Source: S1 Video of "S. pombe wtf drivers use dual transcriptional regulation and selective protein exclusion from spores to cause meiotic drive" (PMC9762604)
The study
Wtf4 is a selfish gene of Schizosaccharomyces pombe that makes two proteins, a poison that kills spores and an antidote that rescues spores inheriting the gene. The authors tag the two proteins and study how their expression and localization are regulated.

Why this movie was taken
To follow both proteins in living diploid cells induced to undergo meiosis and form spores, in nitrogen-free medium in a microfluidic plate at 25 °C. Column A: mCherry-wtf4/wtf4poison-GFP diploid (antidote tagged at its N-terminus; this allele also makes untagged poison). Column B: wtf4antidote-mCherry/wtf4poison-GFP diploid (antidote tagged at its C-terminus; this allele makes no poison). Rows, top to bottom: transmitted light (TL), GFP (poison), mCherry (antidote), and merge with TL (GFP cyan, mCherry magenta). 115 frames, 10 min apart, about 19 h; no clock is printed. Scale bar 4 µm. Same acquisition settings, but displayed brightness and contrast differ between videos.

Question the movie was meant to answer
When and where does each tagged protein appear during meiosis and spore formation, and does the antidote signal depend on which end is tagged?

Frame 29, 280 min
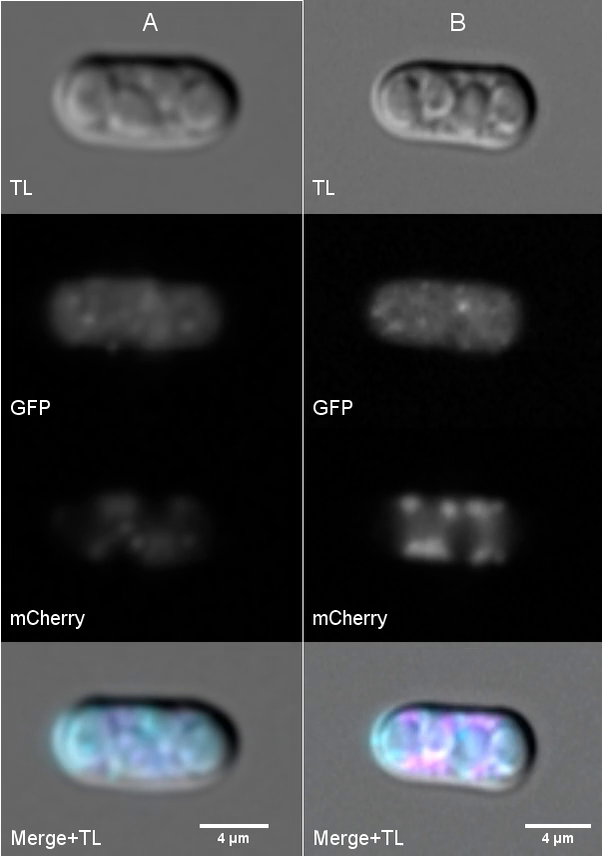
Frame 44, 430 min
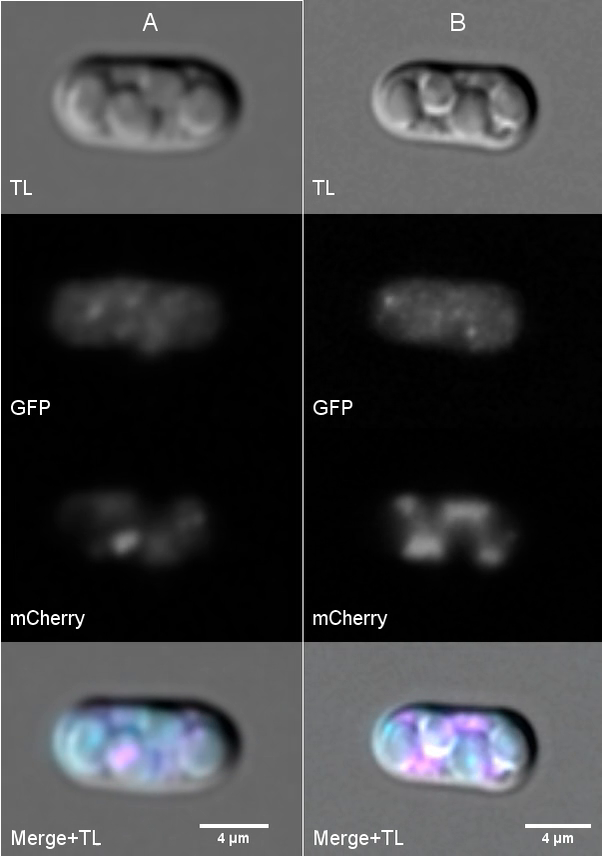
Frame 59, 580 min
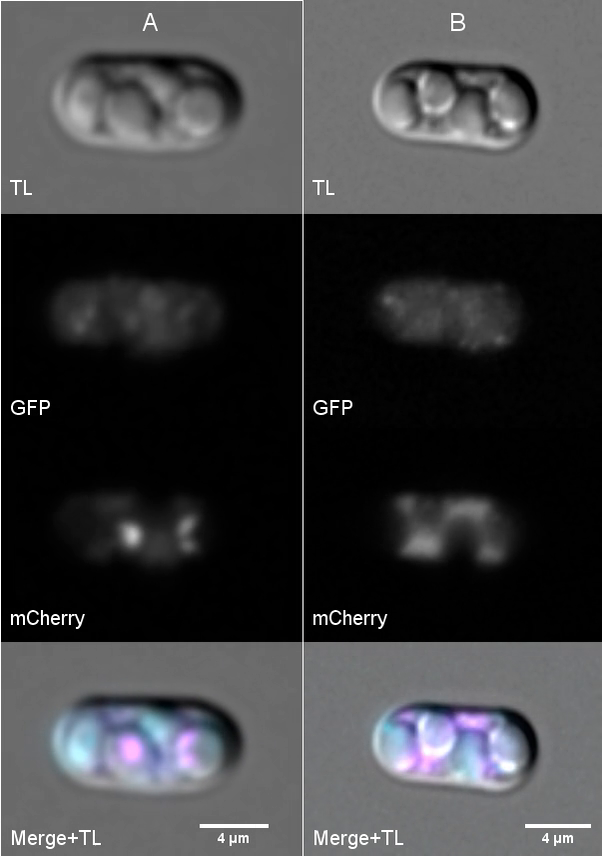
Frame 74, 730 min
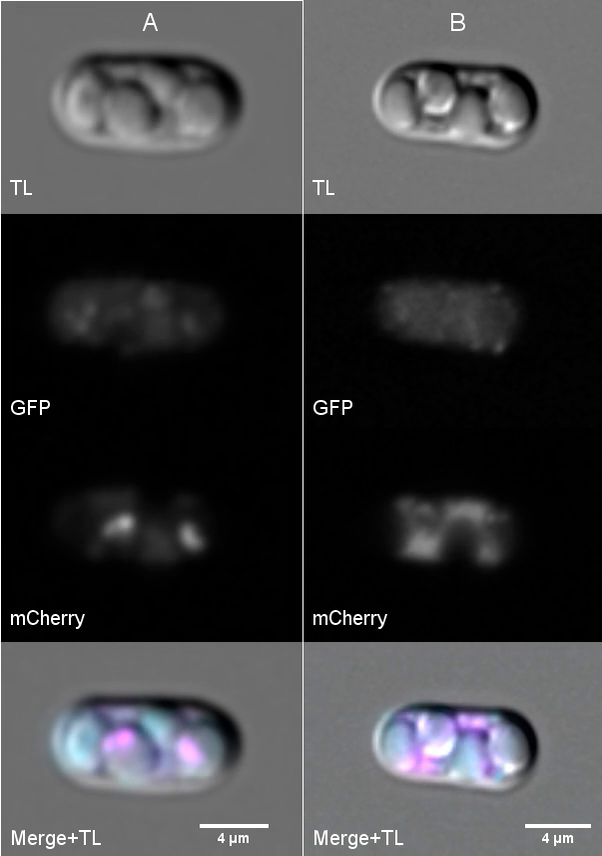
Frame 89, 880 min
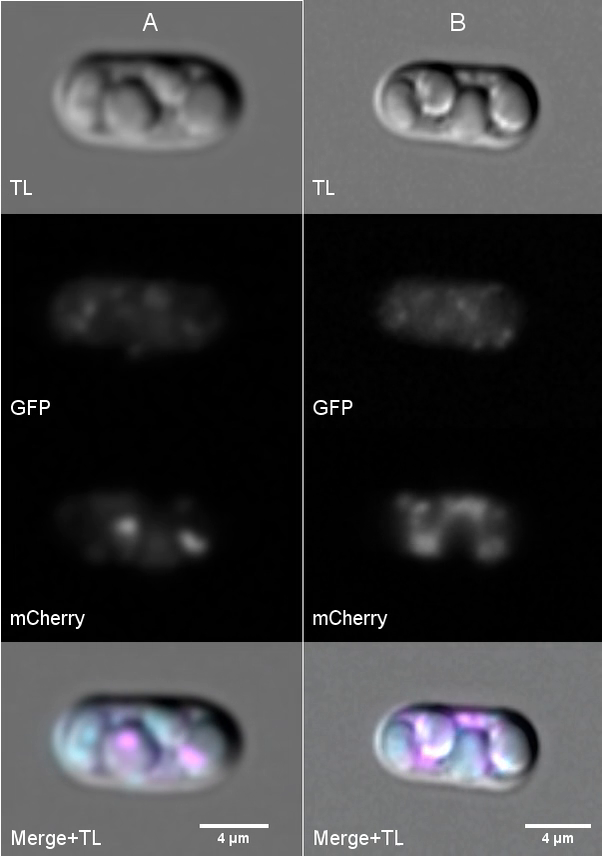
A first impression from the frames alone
C-terminally tagged antidote made before the divisions is left outside the spores and persists there for over 14 h. Seen: antidote-mCherry is abundant at 0 min. As outlines sharpen (230-280 min) it clears from one end and breaks into clumps that fill the gaps between spores, and it remains there to 1140 min while dimming slowly. Poison-GFP stays spread over the spores at the same time, so the two proteins are partitioned differently. Inference: mother-cell antidote sits in a compartment, probably vacuole or endosome, that forespore membranes do not capture. An early antidote that cannot enter spores would leave non-inheriting spores unprotected, which a killer gene needs. The persistent signal could instead be protease-resistant free mCherry in vacuoles.

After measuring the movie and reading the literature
Antidote is left outside forming yeast spores
In the one fission yeast cell that could be measured, red-tagged antidote became depleted from three of four forming spores and stayed in the gaps between them for about 14 hours while poison lay over all four, which the source paper itself reports, counts and draws in its model.

When fission yeast makes spores, each new membrane encloses a nucleus and part of the mother cell's cytoplasm; the rest stays in the ascus. The first reader saw antidote-mCherry among what is left behind. In the one cell available this holds, with limits.

Untested first: the movie has no vacuole, nuclear or forespore-membrane marker, no z-stack and no pulse label, and no second movie exists.

Before spores appear, the regions that will become spores hold more antidote than the rest (inside/outside 1.26-1.76). Once outlines show, the ratio is 0.68-0.79 while poison in the same masks is 1.29-1.39. Three of four spores are depleted at every shift tested; the fourth, s2, is not (0.88-1.32). Random ellipses give an antidote ratio this low in 1.8-5.4% of placements when spores form, but in 7.4-11.2% at the end. Poison is within its random range throughout, meaning spread and not enriched. The clumps stay in place, correlating 0.84 or better with the pattern at about 340 min, and dim by 28-42%.

Late in the movie two spores gain antidote and poison is concentrated in the other two. So the first reader's picture of evenly spread poison fails at late times. The paper describes antidote enrichment in two of four spores, and S3C shows a similar complementary ascus.

The probable cause is delivery of antidote to vacuoles, shown in vegetative cells with a dye, and failure of forming spores to enclose mother-cell vacuoles. Here that is inference. Blots show mostly free mCherry, with at most a faint full-length band in synchronized meiosis, so what lasts is red fluorescence, perhaps cleaved tag, and not demonstrably working antidote. The tag alone does not explain the pattern: mCherry-poison enters spores and unfused mCherry from the antidote promoter is seen in two spores rather than the gaps.

This is already the source paper's conclusion. Its text cites this video panel for signal outside spores, Fig 4D counts antidote exclusion relative to poison over 100 asci with a promoter-swapped allele, Fig 5C and S3C show this genotype, and Fig 6 draws clumps along both long sides. The discussion makes the same vacuole suggestion and the same point about unprotected spores. The nearest other paper opened, PMC7591262, established vacuolar targeting.

What is left is a time course in a single ascus. Photoconverting early antidote beside a vacuole marker would separate old protein, free tag and new synthesis. As a discovery it should score low.

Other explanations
1. The lasting signal is mostly free mCherry cleaved in vacuoles. For: S4C and S5B show free mCherry and no full-length band; in synchronized pat1 cells S6C and S6E show a faint full-length band labelled mainly at 3-9 h, with free mCherry strong throughout. Against: the authors' argument that free fluorophore is soluble and tagged Wtf4 is not, which does not cover tag freed inside a vacuole. About 0.75; compatible with the best explanation, but persistence of working antidote is then not shown.
2. Continued synthesis in the ascus rather than persistence. For: no pulse label. Against: whole-cell mCherry falls slowly after frame 34. About 0.1 as main source.
3. Blur or bad registration imitates exclusion. For: s2 ratio depends on shift (0.88-1.32); late ratio is within the null. Against: mid-movie result holds at all shifts for s1, s3 and s4, and GFP does not show it. About 0.05.
4. mCherry itself is left out of spores, whatever it is fused to. Against: mCherry-poison enters spores (Fig 4); unfused mCherry from the antidote promoter is seen in two spores, not in gaps (Fig 2B, S7A); in cell A N-tagged antidote forms bright foci in two spores. About 0.02.
5. Red autofluorescence. Cell A also shows dim mCherry-channel patches around frame 30, partly in gaps, when contrast is stretched (not quantified; display differs between columns). It could contribute a little; S5A empty-vector cells show little red. About 0.03 as main source.
6. Display scaling: cannot create spatial separation without saturation. About 0.01.

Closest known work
PMC9762604 (source, opened): same observation, same video panel, same vacuole and no-protection reading; only the inside/outside time course of one ascus is unplotted.
PMC7591262 (opened, passages; nearest other paper): antidote goes to vacuoles and inclusions, poison is carried along and appears reduced in antidote-containing spores; focuses on spores and vegetative cells, not the ascus remnant.
PMC5478261 (opened, passages): Wtf4-GFP, both proteins tagged, fills the ascus around mature spores and is enriched in two; ascus signal attributed to poison.
PMC10721834 (opened, passages): ubiquitin- and ESCRT-dependent sorting of another wtf antidote; does not address this ascus pattern in the passages read.
PMC6711709 (search opening only): budding yeast leaves nuclear senescence factors outside gametes; analogy.
Left as new: nothing beyond a single-cell time course.

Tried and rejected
Went against the reading: s2 is not depleted; the late pooled mCherry ratio is inside the random-placement null; GFP spore enrichment is no greater than chance, so my earlier use of GFP above 1 as a positive control for spore packaging is withdrawn and it serves only as a contrast; cell A has dim early patches partly in gaps (all). A first crop was wrong. GFP correlation offset 273 was weak and replaced by panel spacing, then tested for sensitivity. Clump ROIs are circular near frame 34. Exponential half-lives not used, since bleaching is uncontrolled. GFP-mCherry correlation (0.21-0.68) is driven by cell shape. Some paper text and figures were opened in the same block as the first pixel check, so measurement was not blind to them.

